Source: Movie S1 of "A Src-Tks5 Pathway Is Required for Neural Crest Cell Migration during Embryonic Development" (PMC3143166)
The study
The authors inject one-cell-stage zebrafish embryos with morpholinos against Tks5, a Src substrate, and examine neural crest cells and the tissues they form. They also use Src family kinase inhibitors and a mouse neural crest stem cell line.

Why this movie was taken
It is the control for the live imaging series. The embryo is Tg(sox10:RFP), injected with a control (Tks5 mismatch) morpholino and imaged at 30 hours post fertilization. RFP, shown here in greyscale, labels pre- and post-migratory neural crest cells. Single panel of the trunk region; each frame is a Z-projection from laser confocal microscopy. Stated timing is one frame per 10 min for 1.5 h; the file has about 12 frames, slightly more than that implies, and no clock is printed. Scale bar 30 µm. Body axes are not labelled in the frames.

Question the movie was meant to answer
How do the labelled cells behave over this period in a control embryo, in position and in shape?

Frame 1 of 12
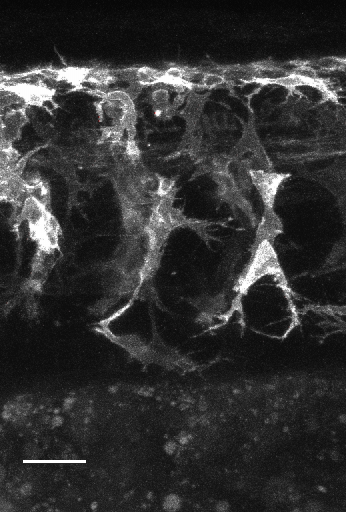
Trunk neural crest cells in this 30 hpf control embryo lie strung out in segmental streams between the dorsal crest and the yolk, as expected partway through ventral migration. The continuous RFP-positive band along one edge is probably dorsal crest, with some cells yet to leave. The granular tissue opposite is probably yolk, its glow likely autofluorescence, so dorsal lies at the band.

Between them, labelled cells form about three columns roughly 50 µm apart, close to one somite length. That fits the medial route between somite and neural tube or notochord, where zebrafish trunk crest moves as single-cell chains with one leader in front (PMC4893160). The columns begin about 50 µm below the dorsal edge, so much of their length probably lies beside the notochord.

The cells already look motile: they are stretched dorsoventrally and joined end to end, and the most ventral ones extend long, forked processes. The middle column ends in a dim, sheet-like cell that hangs from a bent process just above the yolk. One mid-column cell sends a branched spray of fine protrusions into the gap toward the next column. Such protrusions are normally actin-driven and probe matrix and neighbours, but a still frame cannot show which are advancing.

Tks5 is a Src-phosphorylated scaffold that, in other cells, builds podosomes and invadopodia, the actin structures that degrade matrix. With the mismatch morpholino, Tks5 should be intact, so this movie sets the baseline for cell displacement and shape change.

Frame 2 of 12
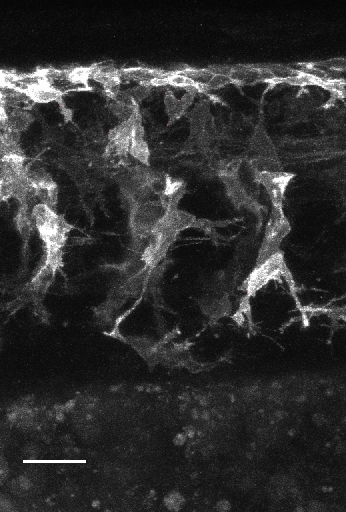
The crest cells are remodelling their edges much faster than they are moving their bodies. The three columns keep their places over about 10 minutes, and shifts of a few micrometres are shared with the surrounding tissue, so net ventral migration is not yet clear.

Just below the dorsal band, a cell that was curved like a hook is now a broad, wedge-shaped sheet tapering toward the band, and a neighbouring cell has put out a short process ventrally. The spread cell probably has a fresh lamella, built by branched actin at its ventral edge, although rotation of the cell could contribute.

Ventrally, the sheet-like lowest cell of the middle column has raised bright, blunt protrusions on the side facing the third column, so it now seems to be polarising along the body axis rather than ventrally. In the third column, the two processes that closed a loop have come apart, which suggests retraction or lost contact. A cell in the first column now extends thin, filopodium-like processes into the intersegmental gap, while the mid-column spray persists but is rearranged. Such turnover fits cells sampling matrix and neighbours, keeping only some contacts.

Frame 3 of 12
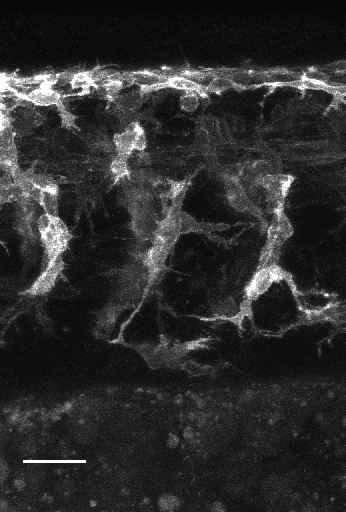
The crest cells now move their bodies as well as their edges. The wedge-shaped cell below the dorsal band has pulled in its dorsal tail by roughly 12 µm and drawn its sheet into a compact, two-lobed body. Its ventral tip lies several micrometres further on, with fine new processes ahead. The neighbouring columns shift by only 1–2 µm, so this is not embryo drift. Spreading followed by rear release suggests a migration step, with actomyosin contraction probably hauling the body forward. The broad sheet also collapsed, however, so this could be partly a change of shape. Its brighter RFP probably reflects thickening.

In the first column, the upper cell's bulk has also slid ventrally, leaving a thin dorsal link.

At the ventral end, the lowest cell of the middle column is advancing toward the third column rather than toward the yolk. Its protrusions have fused into a bright, ragged front that has moved about 8 µm beyond tissue drift, probably an actin-rich leading edge.

Contacts between columns are growing too. The mid-column spray has lengthened to reach or overlap the third column, a long ventral process from the third column now spans the same gap, and the opened loop has closed again. Contact loss there was therefore brief, although a projection cannot prove that the cells touch.

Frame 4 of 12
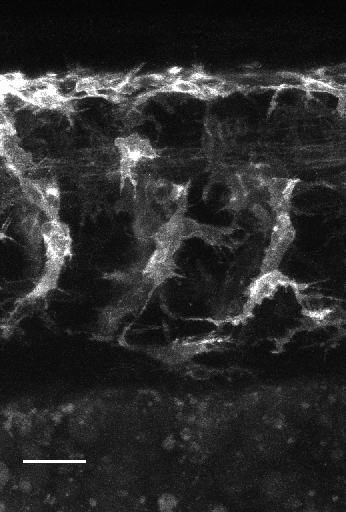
The isolated crest cell below the dorsal band continues ventrally, while at the other end of the middle stream the lowest cell keeps advancing sideways. The isolated cell's trailing and leading ends have each moved about 5 µm, against only 1–2 µm of apparent drift in the columns. Its two lobes have become an angular body with two sharp ventral prongs and a lateral point. Because the rear follows while new processes form ahead, this now looks like a real step rather than just the collapse of a sheet. Actin-driven extension at the front with actomyosin contraction behind probably powers it.

The lowest cell of the middle column has pushed its bright, spiky front about 8 µm closer to the third column, while its rear stays tied to its own stream by the bent process. Two intervals of advance in one direction make this directed movement, not a passing probe.

Elsewhere, most activity is exploratory. The mid-column spray has pulled back about 5 µm from the third column and broadened, so that growing contact was temporary. The third column's long ventral process still spans the gap, but the ventral loop has opened again as its lower strand withdrew. Near the dorsal band, a short ventral process has also shrunk. Column positions hold while cells extend processes, test them and retract many within about 10 minutes.

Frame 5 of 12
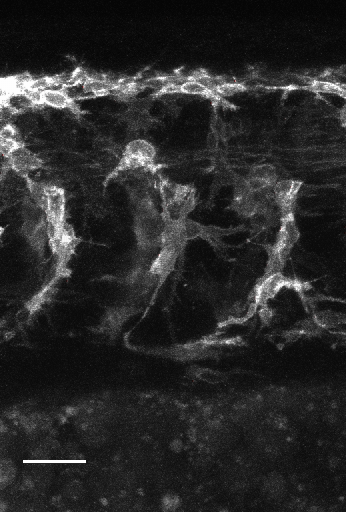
The isolated crest cell has changed its front and paused its ventral advance. Its two ventral prongs are gone, and its body has rounded into a dome with two diverging arms, one curving ventrally, the other reaching toward the top of the middle column. The rear advanced only about 2 µm, while the lowest tip is several micrometres less ventral than the old prongs. The cell is probably dismantling one actin front while building others, perhaps guided by contact with the column. Rounding before division is possible, but the retained arms make it uncertain.

The first column's upper cells now join the lower ones by only a thin link, so these streams are elastic rather than fixed chains. A lower cell there has sent a filopodium about 15 µm into the gap.

Ventrally, the third column's long process has withdrawn by nearly 20 µm, just as the middle column's lowest cell comes alongside. That cell has stretched from a sheet into a spindle, its bright front about 3 µm nearer the third column and its tail drawn thin along the bent process. The pairing could reflect contact, though the projection cannot show it. Below the dorsal band, strands descending between two columns are clearer, perhaps from another departing cell, though focus may contribute.

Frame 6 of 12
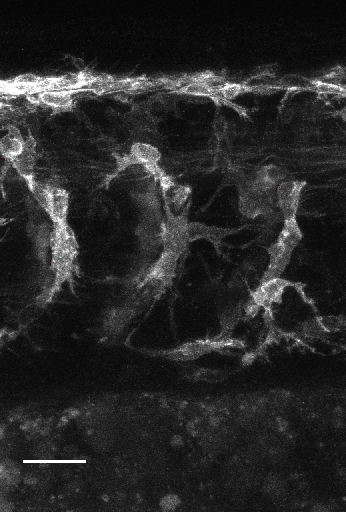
The isolated crest cell is shifting its substance into its arms, most strongly the one toward the middle column. That arm has thickened from a slender point into a stout bridge that meets or overlaps the column's top, while the dome has shrunk to a small oval. The opposite arm has also spread, with a ragged, probably actin-rich edge, so the cell has not settled on one front. Its rear barely advances. Reshaping into broad arms makes the pre-division rounding I raised less likely; it may instead be joining the stream.

The first column's upper link has thickened again, supporting the idea of an elastic chain. Below a new waist, its lower cell has bunched up with short ventral spikes, and its long filopodium has gone, so that probe lasted about one frame.

Ventrally, the middle column's lowest cell has nearly closed the gap, its front now only a few micrometres from the third column and almost stationary. Its body has thickened behind that front, so mass is following. The third column has lost its own strand toward the middle column but put out a branching spray beside the arriving cell. The strands below the dorsal band now reach further ventrally and fork, which fits a slender cell extending, though focus remains a caveat.

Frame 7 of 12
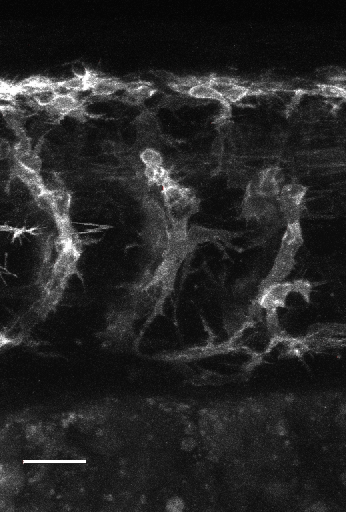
The isolated crest cell has resolved its two competing fronts in favour of the middle column. Its free arm, about 20 µm long, has gone, while the side facing the column is now a thick, knobbly mass continuous in projection with the column's top. The rounded rear trails behind and has moved only about 3 µm ventrally. The winning contact probably stabilised adhesion and actin there while contractility withdrew the other arm. This supports the cell joining the stream, although the projection cannot prove contact.

The first column is also becoming more continuous: its rounded upper cell has stretched out, and the waist below has filled in. Two fine, straight processes now reach about 17 µm into the gap, while a spiky-ended process from a cell outside the field approaches from the other side.

Ventrally, the middle column's lowest cell now bridges two streams. Its forked front meets or overlaps the third column, while its thinning tail still follows the bent process back to the middle column. The third column's long arm on its far side has retracted. The forked end below the dorsal band has disappeared, so that extension has retracted or left focus.

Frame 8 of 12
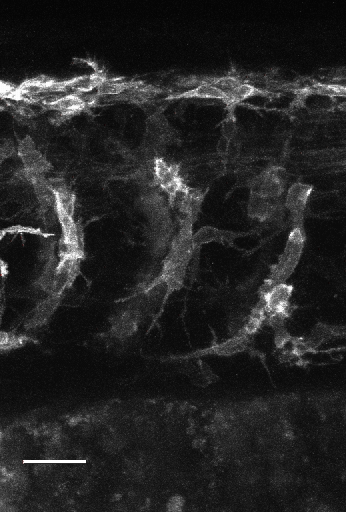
The middle column's lowest cell has let go of its own stream and now belongs, in projection, to the third. Its body runs smoothly into the third column, while its tail tapers to a faint end where the bent process used to be. The middle column's matching ventral process has pulled away, so the link probably snapped or was released as the cell pulled forward. A leading cell thus appears to change streams, although two overlapping cells cannot be excluded.

The isolated crest cell settles further onto the top of the middle column. Its rounded rear has become ragged and angular, and the knobbly mass at the column's top has narrowed into a smooth tube. The rear advances only about 4 µm, so this is mostly reshaping.

In the first column, the upper cell has lost its bright ventral strand and is now dim and flattened, which leaves the forked top of the cell below standing out. The upper cell has probably spread and thinned, though a focus shift could contribute. The two straight processes have gone and one short, curved one remains, while the neighbouring process from outside the field has thickened and gained about 8 µm, nearly reaching the column.

The third column's hooked cell has withdrawn its side arm into a compact body, and the middle column has grown a process roughly 9 µm toward the first.

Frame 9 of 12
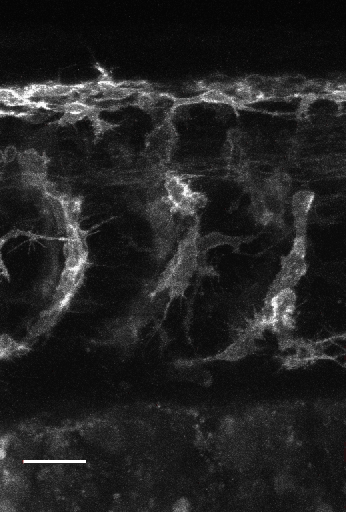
The dorsal crest is sending out new ventral processes while the isolated cell settles onto the middle column. A cell under the dorsal band now extends a forked process about 10 µm ventrally from what was a smooth bulge. Above the middle column, a faint sheet has become a clearly outlined extension running from the band almost to the isolated cell. Both may be cells starting down the path, though focus could sharpen the second.

The isolated cell's rear has shifted about 7 µm ventrally, roughly 2 µm of it shared drift, and its compact body now caps the column.

In the first column, a thin, bright link again joins the dim upper cell to the one below, whose forked top persists. The neighbour's process now meets or overlaps this column, thinner and with a star of filopodia.

Ventrally, the cell that crossed to the third column is pulling in its tail by roughly 7 µm beyond drift, while its bulk gathers against the column. Rear retraction after a new front contact is the second half of a migration step. The middle column's process toward the first column has withdrawn by roughly 15 µm, so that long probe was temporary.

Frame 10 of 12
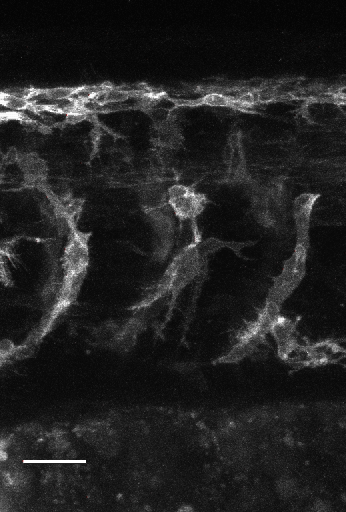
The isolated crest cell has rounded up and partly separated from the middle column, so my account of it joining the stream was premature. Its ragged cap is now a smooth, rounded body about 15 µm across, with a smaller lobe at its side and short spikes, held to the column by a thin stalk. The column cell below has drawn its bulk ventrally and lengthened its leading arm by about 10 µm, so it probably stretched the link. The rounding reopens pre-division as a possibility, since trunk crest cells stall before dividing (PMC4893160), though the cell may simply be detaching or contracting.

Under the dorsal band, the forked process has grown another 13 µm or so into two distinct branches, now more persuasive as a cell starting its descent. The extension above the middle column has faded to a diffuse haze, so focus may explain its earlier appearance.

The neighbour's process has pulled about 10 µm back from the first column, consistent with a transient or merely overlapping contact. In the third column, the cell that crossed over has shortened its body to a pointed end, about 6 µm further in, and lost its thread to a faint remnant behind. The bright hooked cell shifts ventrally.

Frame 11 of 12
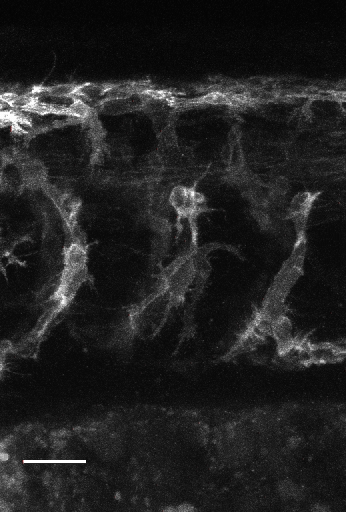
A dorsal crest cell is now probably moving its body into the path it had been probing. Under the dorsal band, the forked process has become a broad trunk; its side branch has gone and its tip advances only a few micrometres. This suggests one front was kept and filled, strengthening my reading of a cell starting its descent. A second arm now runs obliquely ventrally from the same area toward the first column.

The isolated cell stays tethered to the middle column without net ventral movement. It keeps its two unequal lobes but has lengthened a dorsal filament and put out a ventral process about 10 µm long beside the stalk. This renewed probing makes simple pre-division rounding less likely, though the lobes leave division unresolved.

In the first column, the bright cell's bulk shifts about 5 µm ventrally below a thin link, while the neighbour's process retreats further. The third column's upper part also narrows to a waist below a small dorsal lobe. These chains probably stretch as cells redistribute, without dissolving.

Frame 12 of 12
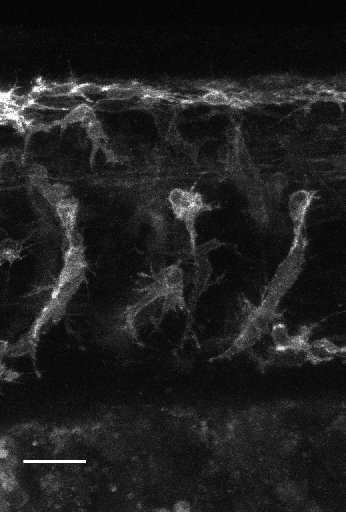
The dorsal crest cell I judged to be starting its descent is now resolving into a distinct cell, with its arched body set off from the band by a dark gap in projection. Its trunk has split again into two ventral branches, so the single front I described was brief. The oblique arm is continuous with this cell and ends near a thin descending process. Its apex has hardly moved, so it is reshaping more than descending.

Below, streams loosen and lengthen together. In the middle column, the brighter ventral cell has pulled its dorsal end back by roughly 10 µm and spread short processes, leaving a dimmer cell on the stalk. The third column separates from the bright hooked cell. The first column's leading tip advances about 8 µm ventrally, probably by actin-driven extension, while its waist thickens. The third column's lower end hardly moves.

The isolated cell stays put, its ventral process and most of its dorsal filament gone, and shows no clear division. Rounded, stalled and still tethered, it may be preparing to divide or simply resting between steps.

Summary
Trunk neural crest cells migrate along segmental streams below the dorsal crest, extending actin-rich processes, keeping some and hauling their bodies after them. Times assume 10 min per frame, about 110 min in all, slightly beyond the stated 1.5 h.

At 0 min, three streams of linked cells hung below the dorsal band, with one hooked cell on its own dorsal to the middle stream. During the first 30 min this cell spread, retracted its rear and stepped ventrally. From 40 to 60 min it tried two fronts and kept the one toward the middle stream. By 80 min it capped that stream, and from 90 min it sat rounded on a thin stalk. Meanwhile, the middle stream's lowest cell moved sideways above the yolk. It met the third stream by about 60 min, lost its link to its own stream by 70 min and then drew in its tail. From about 80 min, another dorsal cell extended branches ventrally and by 110 min was separating from the band. At the end, the middle stream's brighter ventral cell had pulled away from the dimmer one.

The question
This movie answers it partly: clearly for shape, less so for position. The cells constantly change form, building, branching and withdrawing processes of 10–20 µm, often within one interval (frames 2–10). Their bodies move unevenly. The isolated cell, if it is the hooked cell of frame 1, descends roughly 30 µm after allowing for about 8 µm of drift, then stops (frames 1, 4, 7, 9, 10 and 12). The lowest cell's front travels about 20 µm along the body axis in 40 min (frames 2–6). Stream tops shift little beyond surrounding tissue. No division is clear. Ten-minute sampling, projection, unlabelled boundaries and fading RFP limit tracking, and dim cells late in the movie may be missed. The band-to-yolk distance grows by only about 3 µm, so trunk growth contributes little. One embryo cannot show variation.

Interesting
1. The lowest cell of the middle stream appears to join the third stream (frames 2–10). In other work leaders direct their chain and keep that role (PMC4893160), and cells crossing to neighbouring chains were described when Notch was blocked (PMC9129880). Crossing in a control may mean that segmental confinement ends near the yolk. Confidence is moderate, because overlap could mimic the transfer. Photoconvert the lowest cell and follow it in three dimensions.

2. The isolated cell kept the arm facing the stream and lost the other (frames 5–7). Contact may select the front and recruit followers, since trunk followers need cell contact to migrate (PMC4893160). Confidence is moderate, because the cell later partly separated. Ablate the stream's top cell and see whether the choice changes.

3. A neighbour's process reached the first stream, then withdrew about 10 µm in one interval and about 15 µm over two (frames 7–11). This could be contact inhibition of locomotion, as trunk crest protrusions collapse on contact in zebrafish (PMC4893160). Confidence is low, because overlap could mimic contact and other probes retract without it. Image two membrane colours every minute, comparing probes that do and do not touch.

